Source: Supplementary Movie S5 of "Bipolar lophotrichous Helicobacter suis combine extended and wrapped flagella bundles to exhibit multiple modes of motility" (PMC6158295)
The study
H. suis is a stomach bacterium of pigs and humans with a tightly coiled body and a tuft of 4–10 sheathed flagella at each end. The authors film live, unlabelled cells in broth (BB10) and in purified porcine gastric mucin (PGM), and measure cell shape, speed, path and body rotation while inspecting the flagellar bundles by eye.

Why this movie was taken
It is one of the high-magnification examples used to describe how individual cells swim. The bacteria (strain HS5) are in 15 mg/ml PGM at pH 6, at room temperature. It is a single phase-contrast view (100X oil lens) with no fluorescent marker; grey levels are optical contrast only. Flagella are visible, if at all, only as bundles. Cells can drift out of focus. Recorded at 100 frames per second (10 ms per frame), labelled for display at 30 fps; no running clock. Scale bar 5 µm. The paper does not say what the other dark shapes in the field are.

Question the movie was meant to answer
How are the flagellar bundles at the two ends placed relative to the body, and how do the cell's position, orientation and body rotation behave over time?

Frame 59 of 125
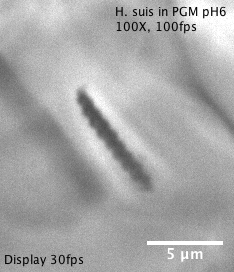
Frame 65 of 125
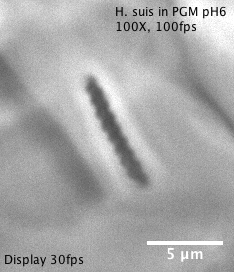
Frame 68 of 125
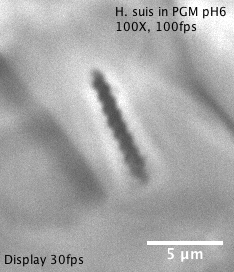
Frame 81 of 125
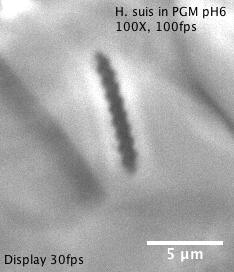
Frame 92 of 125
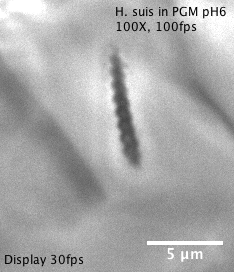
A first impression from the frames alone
Cell reverses travel and body rotation together twice, with no bundle seen to swing out. The frames show travel going from lower-pole-first to upper-pole-first near frame 60 and back near frame 98. The scallops reverse their march each time after a near stop. No extended bundle appears beyond either pole at either switch, and patches beside the body persist around both. In other bipolar flagellates, reversal is usually tied to the two tufts swapping extended and wrapped states. I infer that this cell can reverse while both bundles stay wrapped, by a graded shift in which bundle wins (a tug-of-war) rather than a change of shape. The slow-down through zero before each reversal fits a changing balance better than an abrupt swap.

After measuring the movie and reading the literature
Stomach bacterium reverses travel and spin twice
One coiled stomach bacterium in mucus twice stopped and reversed both its travel and its body rotation; no flagellar bundle is clearly seen to swing out, but this unlabelled movie is too poor around the poles to show that both stayed wrapped.

What could not be shown comes first. Whether both flagellar tufts stayed wrapped is not established: beyond the upper pole the test is spoiled by halo, gel shadow and caption, and the spot filter finds no wrapped bundle in 0 of 26 frames... that is, none of the 26 frames 58-83, just after the first turn. The cause of the turns was not testable without a label.

What is seen is the motion. In one cell, travel and body rotation reversed together at 2 of 2 turning points. I tracked the body and read rotation from the scalloped outline on both edges. The cell swims lower-pole-first at about 9 µm/s, turning about 18 Hz; nearly stops; backs up at 7 µm/s, turning about 8 Hz the other way (frames 60-86); nearly stops; then goes forward again. Intervals exclude zero in 3 of 3 epochs and the background is still. Frame by frame the coupling is loose (r = 0.31).

My angle trace for frames 52-86 reproduces the paper's run 36 at r = 0.999. The authors therefore plotted the first reversal inside one run scored wrapped/wrapped, without naming it.

Evidence for wrapping is partial. Dark spots flank the upper pole in 24 of 95 frames against 5 of 95 at mid-body, but only six are strong, and the lower pole gives 10 of 95. A stricter filter leaves five polar frames. Against wrapping throughout, a faint stub appears at the upper tip in 56-57 and 91-94, and residuals lie beyond the lower pole in 55-57 and later. Only 58-67 is clean there. In S4, the one other reversal I tracked, a tuft swings out as usual. None of 4 other movies shows a wrapped reversal.

The mechanism stays open. Opposed wrapped bundles that nearly cancel are the paper's own picture, so a sign change in their difference would suffice. Motor switching without unwrapping would also do, and has precedent in C. jejuni. A missed ordinary swap is a serious rival: after the second turn the cell leaps to 23 µm/s, the paper's extended/wrapped speed, at 1.7 µm per turn. That leap also speaks against a graded shift, and slowing before a turn is described for ordinary wrapping too.

The paper says the body at times does not appear to rotate in S5; the outline shows slow rotation through much of the backward leg, with near-stops at both ends.

Verdict: paired reversals confirmed in one cell; wrapped throughout about even for the first and less likely for the second; tug-of-war untested.

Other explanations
(a) Motor reversal of wrapped bundles without unwrapping, about 30%. For: coupled reversal of travel and rotation; a wrapped filament reversing without peeling off is reported in C. jejuni. Against: no direct sign of motor sense.
(b) Ordinary swap of extended and wrapped states, missed: about 40% for reversal 1, about 55% for reversal 2. For: tip stubs in 56-57 and 91-94; no detected spots in 58-83; 22.8 µm/s in 99-105 equals the EW mean in PGM (23 ± 8) rather than WW (9 ± 2); 1.7 µm per turn exceeds the pitch; the upper pole is hard to see. Against: no extended bundle clearly seen; upper-side spots up to 96.
(c) Passive push by gel recoil, flow or the second cell entering top left, about 10%, mainly reversal 2. Against: static background; rotation reverses too.
(d) Tracking, focus or aliasing artefact for the motion, under 5%: both edges agree, the angle trace reproduces the published one, body length stays 7.1-7.6 µm in frames 58-87.

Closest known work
Nearest, opened: PMC7332011 (C. jejuni, 2020, passages). In labelled bipolar cells the wrapped leading filament reverses rotation during a switch; about 70% of wild-type switches unwrap, and in straight Δpgp1 cells only about 25%, the wrapped filament reversing but failing to peel off. Same: switching without unwrapping in a bipolar cell. Differs: single filaments, motor switching, not two wrapped tufts.
PMC6158295 (source, opened): same cell, WW mode, opposed bundles, reversal 1 plotted.
PMC10058440 (review, 2023, passages opened): repeats EW/EE/WW; nothing on WW reversal in the passages read.
Abstract listings only, not opened: PMC5711944, PMC9021275, PMC7326100. Murat et al. on M. magneticum known only through the source's summary.
Left as new: scallop-based evidence, in 1 cell, that body rotation reverses with travel within a run the authors scored WW.

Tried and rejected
Background subtraction and body-frame residual filters for bundles beyond the poles: failed at the upper pole and did not cleanly separate extended from unextended phases in S4, so absence is not counted as evidence there. First global segmentation merged background, replaced by a check. Rigid-corkscrew reading dropped: µm per turn ranges 0.5-1.7 and frame-by-frame correlation is 0.31. Matching run 37 failed. Handedness, hence absolute rotation sense, not determined. Graded tug-of-war demoted because of the abrupt second reversal.

